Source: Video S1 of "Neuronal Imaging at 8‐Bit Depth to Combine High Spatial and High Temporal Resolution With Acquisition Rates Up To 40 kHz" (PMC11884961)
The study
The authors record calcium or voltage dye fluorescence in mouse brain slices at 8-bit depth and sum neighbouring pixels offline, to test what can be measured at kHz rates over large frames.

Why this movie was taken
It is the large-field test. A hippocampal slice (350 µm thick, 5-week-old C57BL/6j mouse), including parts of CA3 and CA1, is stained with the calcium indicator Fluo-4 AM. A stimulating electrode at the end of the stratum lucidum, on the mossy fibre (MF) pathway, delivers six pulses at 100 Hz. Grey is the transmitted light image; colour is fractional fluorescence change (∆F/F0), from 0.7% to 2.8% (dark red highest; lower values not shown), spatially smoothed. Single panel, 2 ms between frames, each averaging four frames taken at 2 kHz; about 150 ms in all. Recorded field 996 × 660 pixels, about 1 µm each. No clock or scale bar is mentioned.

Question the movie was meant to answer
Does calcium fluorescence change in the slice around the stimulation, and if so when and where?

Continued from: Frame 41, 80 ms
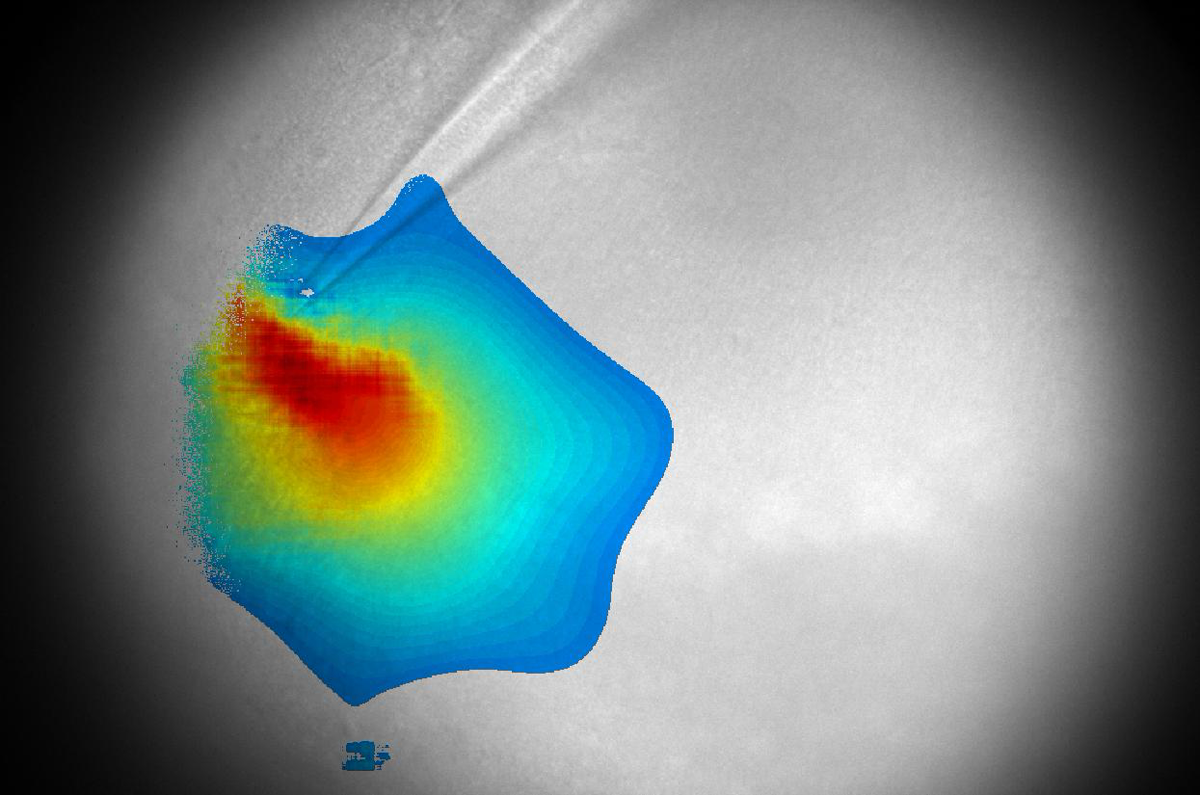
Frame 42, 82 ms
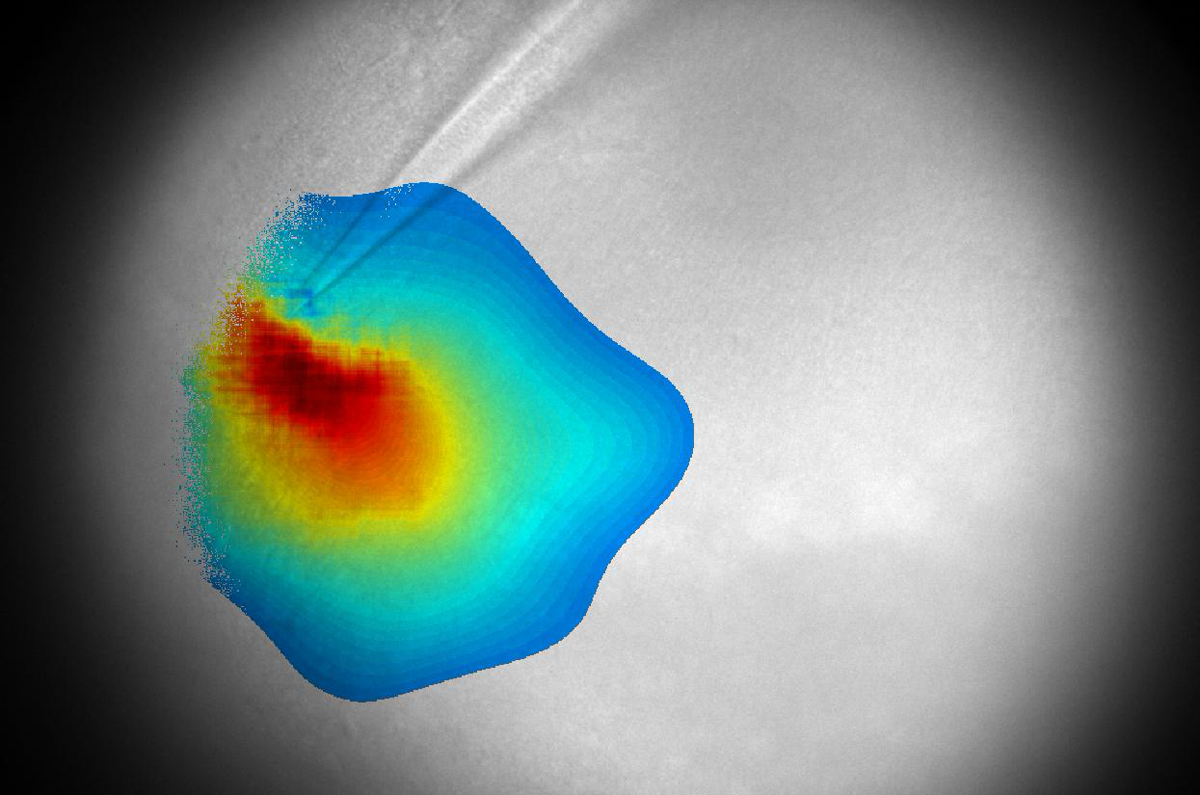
The adjoining CA3 tissue now gives its own response to the probable sixth pulse, one frame after the strip. Flat at 80 ms, it brightens by 0.1 to 0.15% ∆F/F0 at 82 ms toward both the presumed cell layer and CA1, at least as much as the strip gains in the same interval. This repeats the order seen at 70 and 72 ms. A delay near 2 ms fits facilitated mossy fibre synapses exciting CA3 cells; it is too long for spike conduction over about 100 µm. In similarly stained slices, blocking glutamate receptors cut the signal in areas 100 µm from the electrode to a third or less (PMC11727817).

The mossy fibre strip meanwhile completes its rise: a core about 60 µm across, just beyond the electrode tip, sits at the very top of the scale. Fluo-4 is probably still binding calcium that has just entered the boutons, and averaging within each 2 ms frame could also divide a faster rise between two frames.

The edge advances about 13 µm toward presumed CA1 but retreats on a neighbouring side, and the isolated patch is gone, so these marginal changes look like flicker at the cutoff. Distant CA1 stays below threshold.

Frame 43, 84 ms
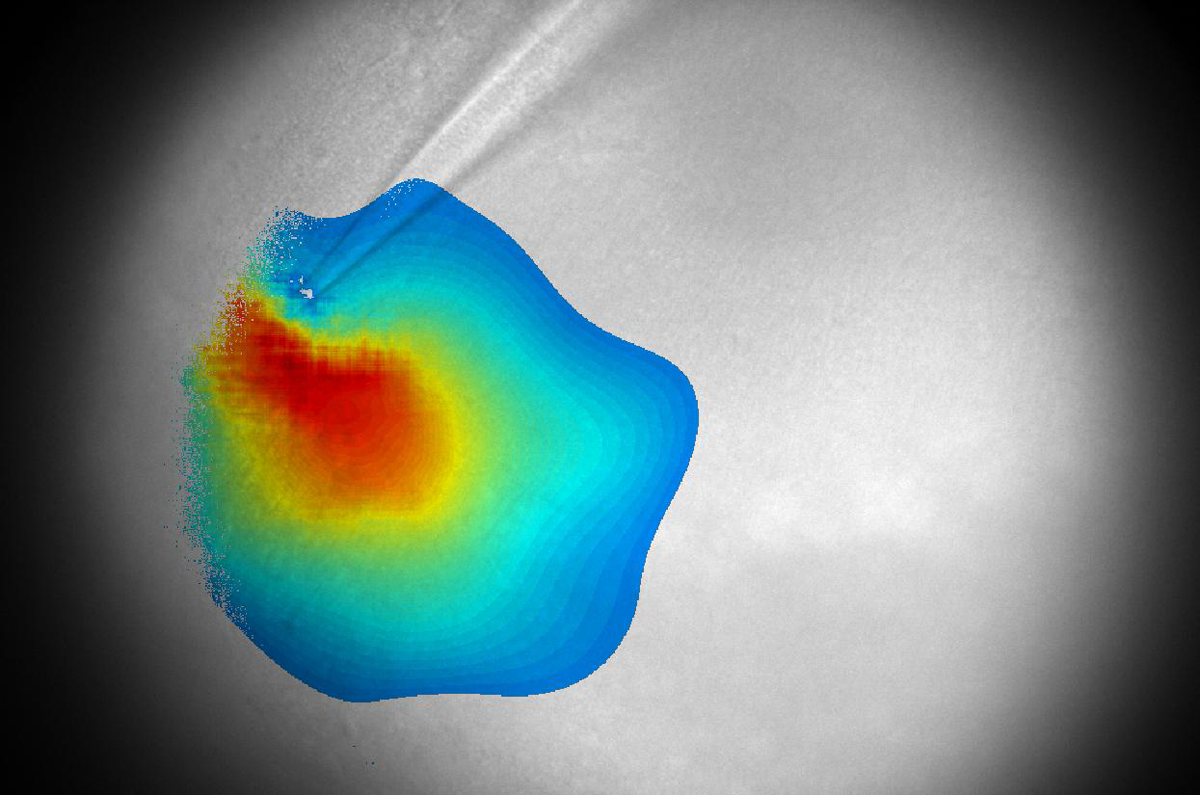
The mossy fibre strip has begun to ease after the probable sixth pulse. The core that topped the scale at 82 ms has dropped below the maximum, most clearly near the electrode tip, as expected if no new volley has arrived and calcium is being buffered and diffusing away. Pumps would act too, but probably account for less of a change this fast.

The adjoining CA3 tissue does not fall with the strip; its signal holds close to the cell layer and strengthens slightly toward presumed CA1. The same divergence appeared at 74 ms, also about 4 ms after a step, so surrounding tissue has now twice started later and gone on rising while the strip fell. That pulse-locked order makes a delayed CA3 contribution, probably synaptically driven dendrites and somata, considerably more plausible than noise, although the map cannot identify the cells.

The outer edge bulges about 40 µm on one flank but only a few micrometres toward presumed CA1, which is more likely cutoff flicker than recruitment. Distant CA1 remains below threshold.

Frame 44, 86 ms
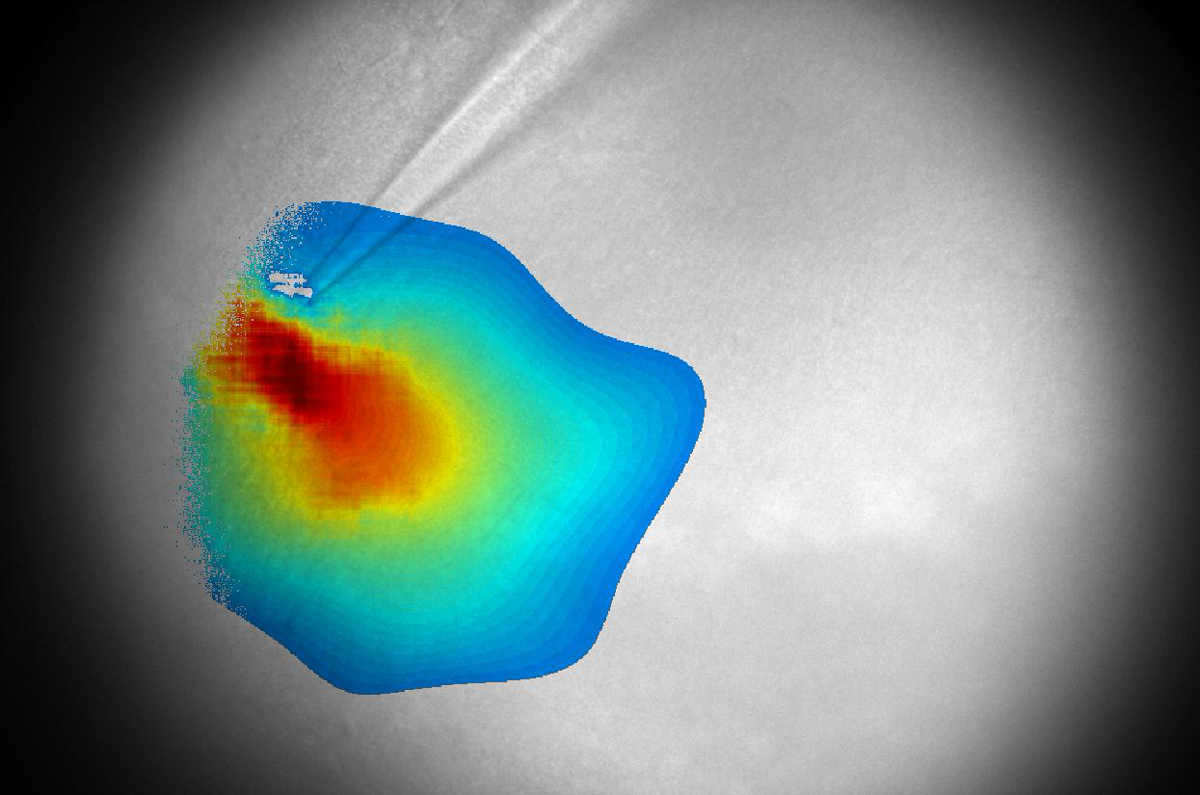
The mossy fibre strip has not settled into recovery: calcium signal beside the electrode tip rebounds to the top of the scale along roughly 50 to 100 µm, undoing the dip that I took at 84 ms for the start of recovery. This rise comes about 6 ms after the last step, so it does not fit another 100 Hz volley. Late spikes in the fibres or delayed calcium entry into CA3 dendrites could produce it, but one frame cannot distinguish these from noise.

The adjoining CA3 tissue does the reverse, giving back much of what it gained at 84 ms and returning to about its 82 ms level. It remains above where it stood at 80 ms, so the step that followed the last pulse survives even though the extra gain does not. The late start of that step, rather than this frame-to-frame seesaw, is the evidence for a delayed source.

The edge gains only about 6 µm toward presumed CA1 while retreating some 20 to 30 µm on a neighbouring flank, so recruitment is still not spreading.

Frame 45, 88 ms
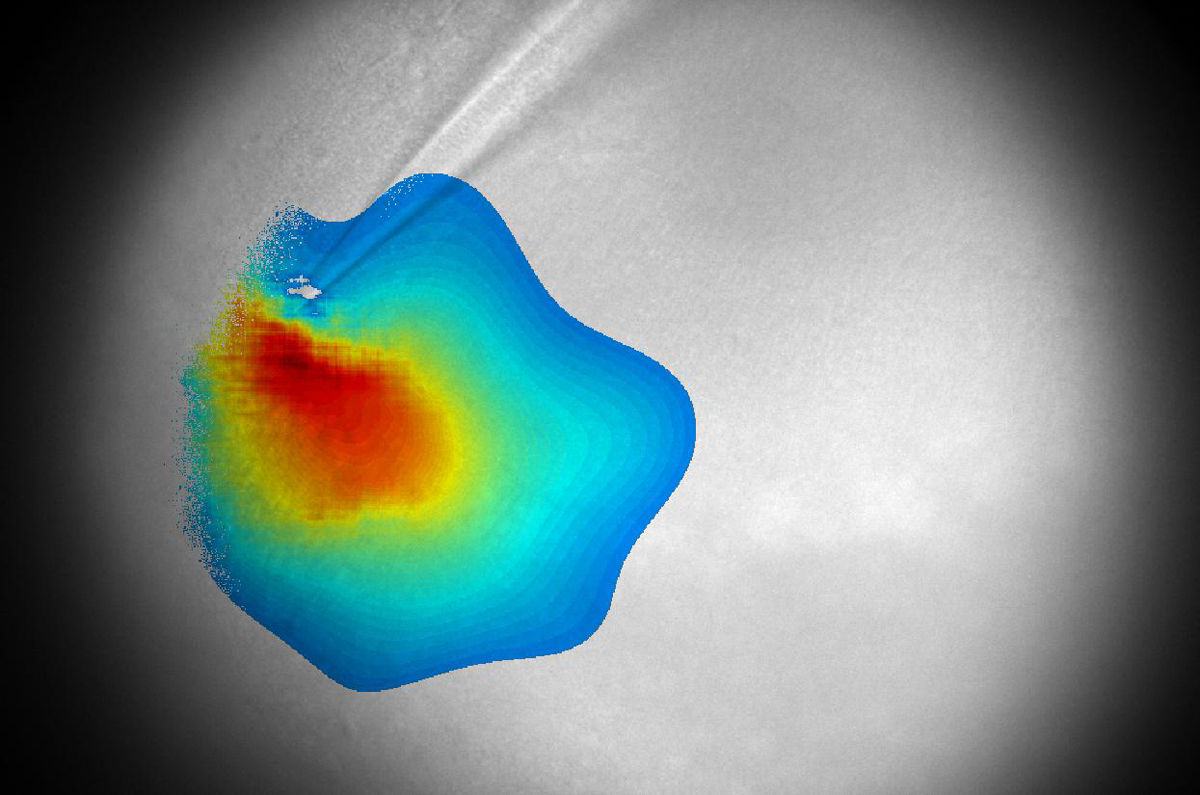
The mossy fibre strip is losing calcium signal again: the core at the top of the scale shrinks from roughly 50 to 100 µm to a patch of about 30 to 40 µm beside the tip. The 86 ms rebound therefore lasted only one frame and is better read as noise than as late spikes or delayed entry. About 8 ms after the probable last volley, buffering and diffusion are likely outpacing any new entry into the boutons.

The adjoining CA3 tissue strengthens instead, with high signal broadening away from the electrode. Slower calcium in synaptically excited dendrites and somata could sustain it while boutons clear. However, strip and surround have now swapped direction in three successive frames, faster than such calcium should reverse, so only a lasting difference would be convincing.

The edge slips back about 7 µm toward presumed CA1 and extends again along the electrode shaft, so there is still no sustained outward recruitment. Whether the train is over depends on there being no step near 90 ms.

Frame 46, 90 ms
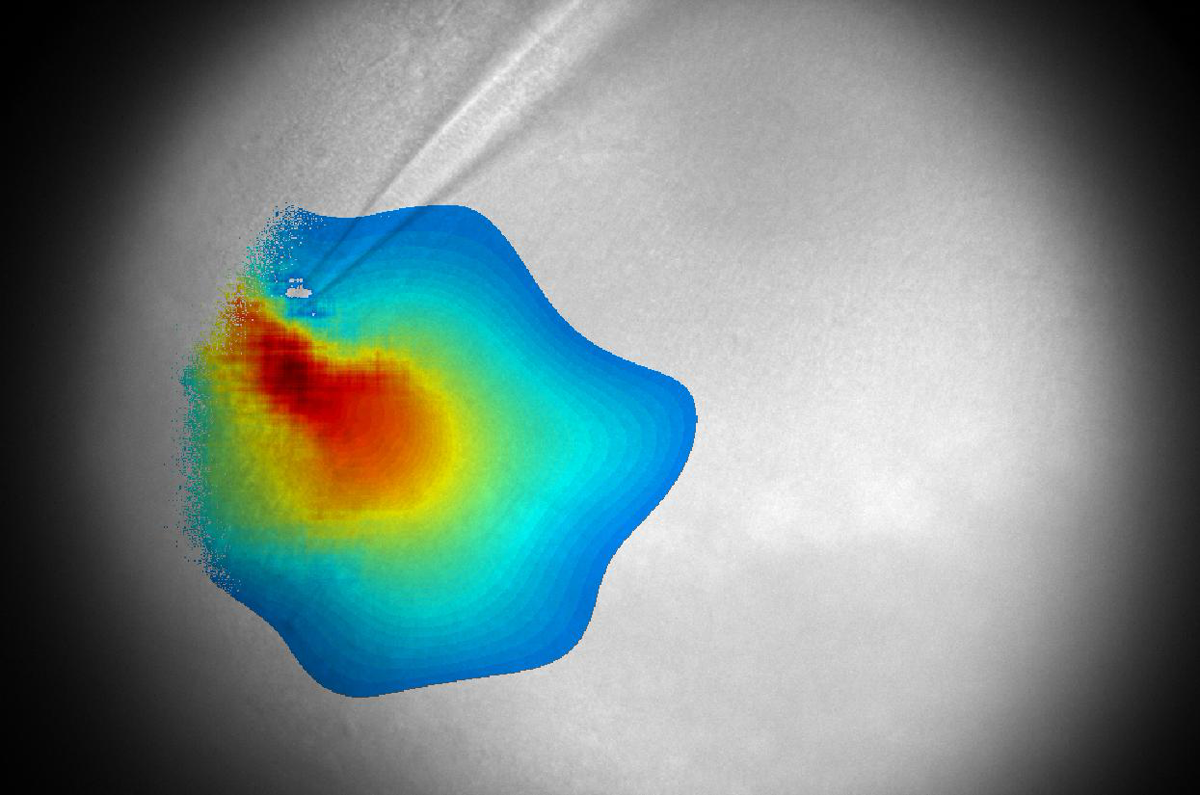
The mossy fibre strip shows a small renewed rise beside the electrode tip, where the core at the top of the scale regrows to roughly 40 µm long. It falls where a seventh 100 Hz volley would, but only six pulses were given, and near the tip the gain is at most about a third of the earlier pulse steps; averaged over the strip it is almost nothing. The core also stays within the range of the off-schedule 86 ms rebound. Noise is therefore likelier than another synchronous entry, although a few late fibre spikes remain possible and the scale's ceiling could hide part of a larger rise.

Calcium overall stays high about 10 ms after the probable last volley, so clearance of the accumulated load, together with release from Fluo-4, is slow compared with the pulse interval. The slight CA3 broadening at 88 ms did not last, so it adds nothing to the case for a delayed source, which rests on the late steps that followed the pulses.

The edge toward presumed CA1 does not move, and the lobe along the electrode shaft shrinks by about 25 µm: recruitment is not spreading.

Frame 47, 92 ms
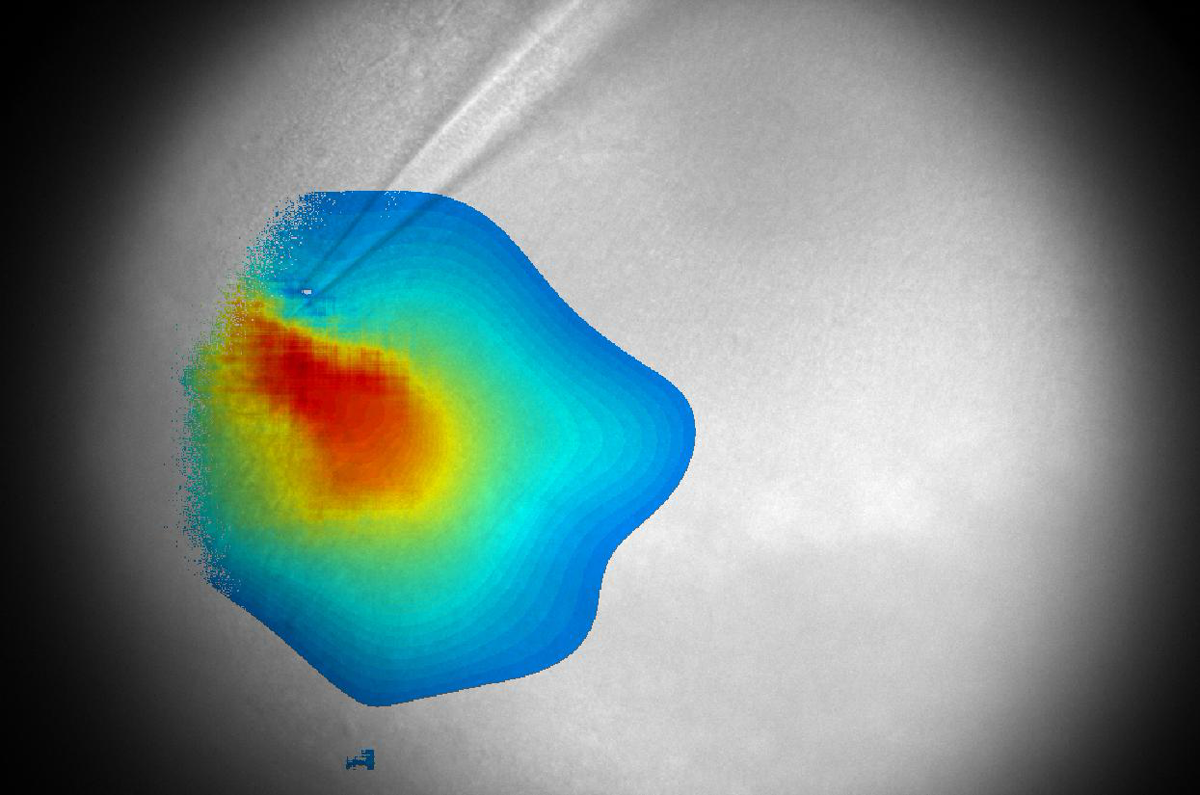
The mossy fibre strip shows no seventh volley: the small core at the top of the scale beside the electrode tip, which reappeared at 90 ms, has disappeared within 2 ms. After the steps at 70 and 80 ms the core kept growing into the next frame, so this fall supports noise over a fresh synchronous entry. It also fits the train having ended with the sixth pulse near 80 ms.

Calcium in the boutons is probably now being cleared without new input, but only slightly so far. The strip stays high, and its part farther from the tip barely changes. Because a similar dip at 84 ms reversed, sustained recovery still needs later frames. The adjoining CA3 tissue roughly holds, which gives no new evidence of a delayed dendritic source.

The edge toward presumed CA1 stays put. Growth of 10 to 20 µm along the electrode shaft and a tiny isolated patch beyond the opposite edge are again near the cutoff, not convincing recruitment.

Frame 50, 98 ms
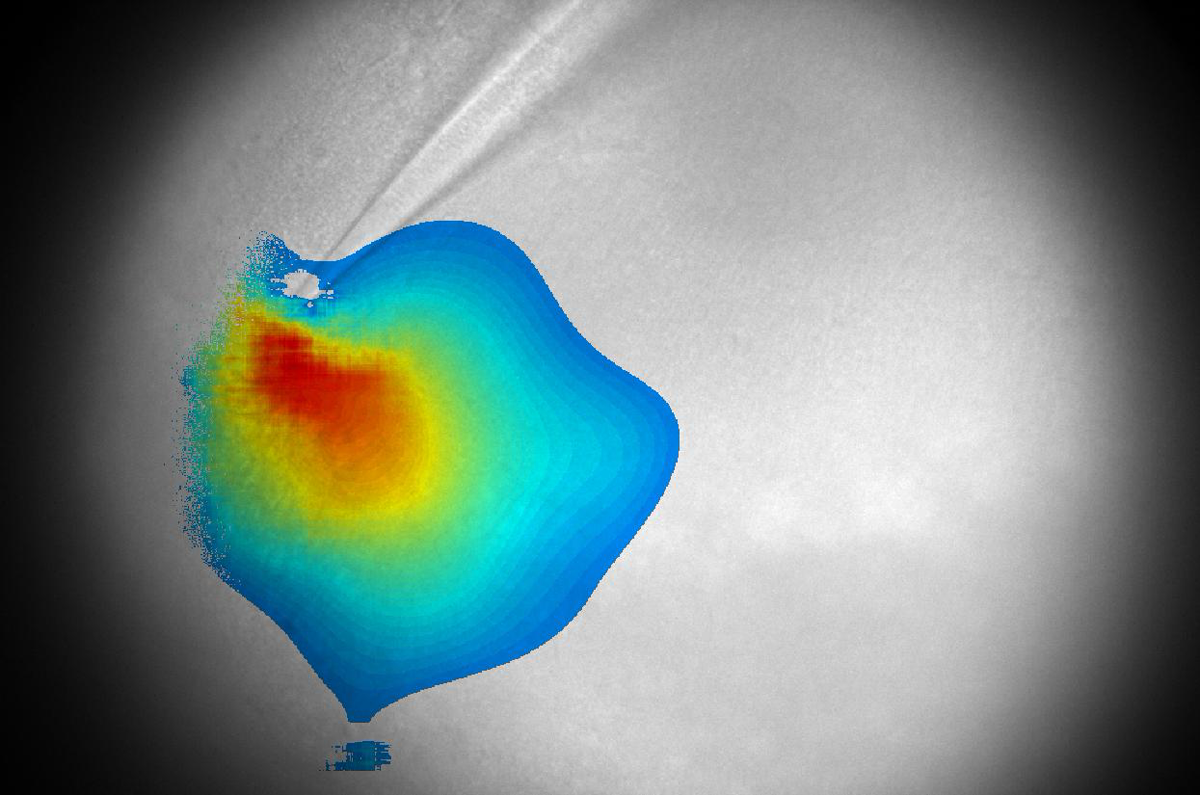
The stimulated CA3 tissue has now begun a sustained recovery, the first to last across several frames. Calcium in the mossy fibre strip falls from 92 to 96 ms, and although it rebounds near the electrode tip by 98 ms, the strip's farther part and the adjoining CA3 tissue end clearly lower. With no fresh step by 98 ms, about 18 ms after the probable sixth pulse, the case that the train is over is stronger.

Most of the signal remains, as expected if pumps and exchangers are slowly removing the accumulated load and Fluo-4 gives up calcium gradually. The adjoining tissue does not outlast the strip; if anything, signal persists best beside the tip, which argues against the prolonged delayed dendritic source I considered earlier.

The edge toward presumed CA1 retreats steadily, by about 13 µm in all, so weak signals are sinking below the cutoff rather than activity spreading. Gaps at the tip come and go, and the extension toward the isolated patch is near the cutoff.

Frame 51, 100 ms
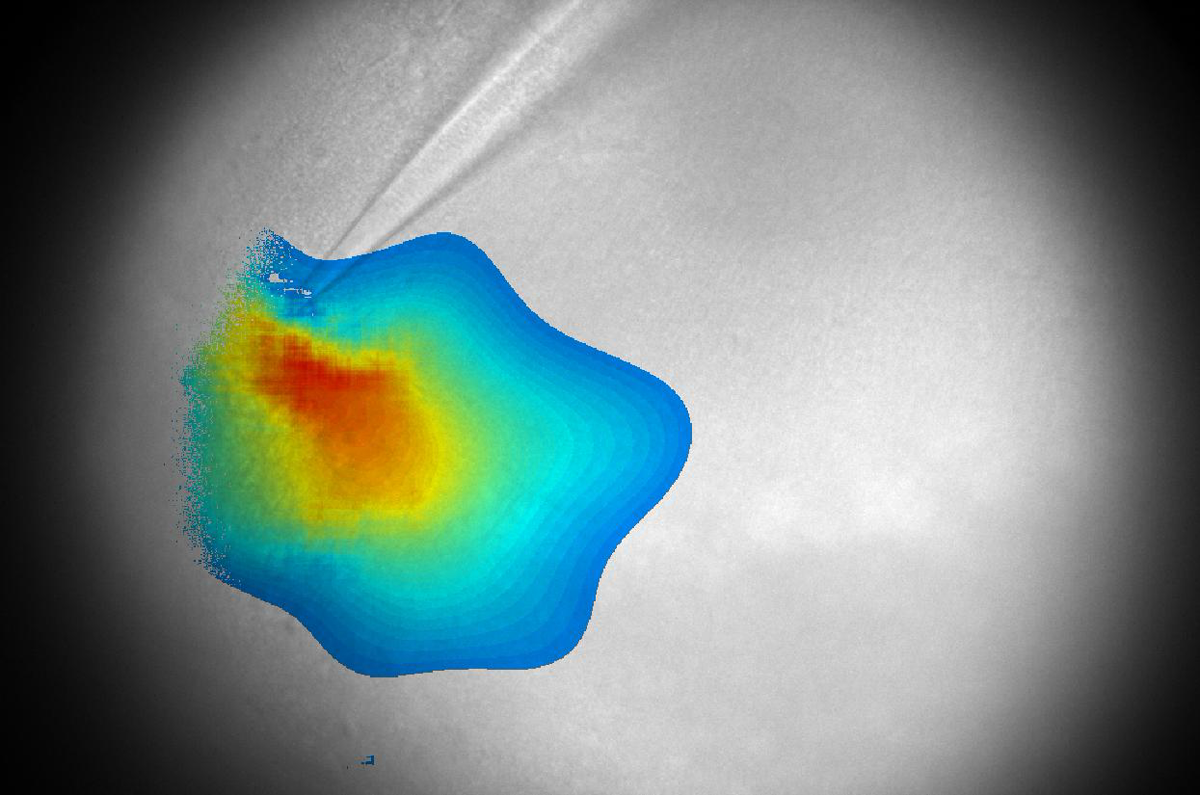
The mossy fibre strip has resumed its recovery: the rebound near the electrode tip at 98 ms is lost within 2 ms, and the high-calcium core shrinks mainly at that end. Another 100 Hz volley would have fallen about now, so a drop instead of a step adds to the evidence that the train ended near 80 ms. Without new spikes, boutons are probably pumping out and buffering their accumulated calcium, although a fall this quick must be partly the noise of the previous rebound.

The adjoining CA3 tissue away from the tip holds, and even broadens slightly toward presumed CA1, so my 98 ms remark that signal persists best beside the tip no longer stands. Slower dendritic calcium could explain this, but similar differences have repeatedly reversed.

The edge regains about 10 µm toward presumed CA1 while the opposite lobe withdraws nearly 40 µm, so weak signals are still fluctuating around the cutoff rather than recruiting tissue.

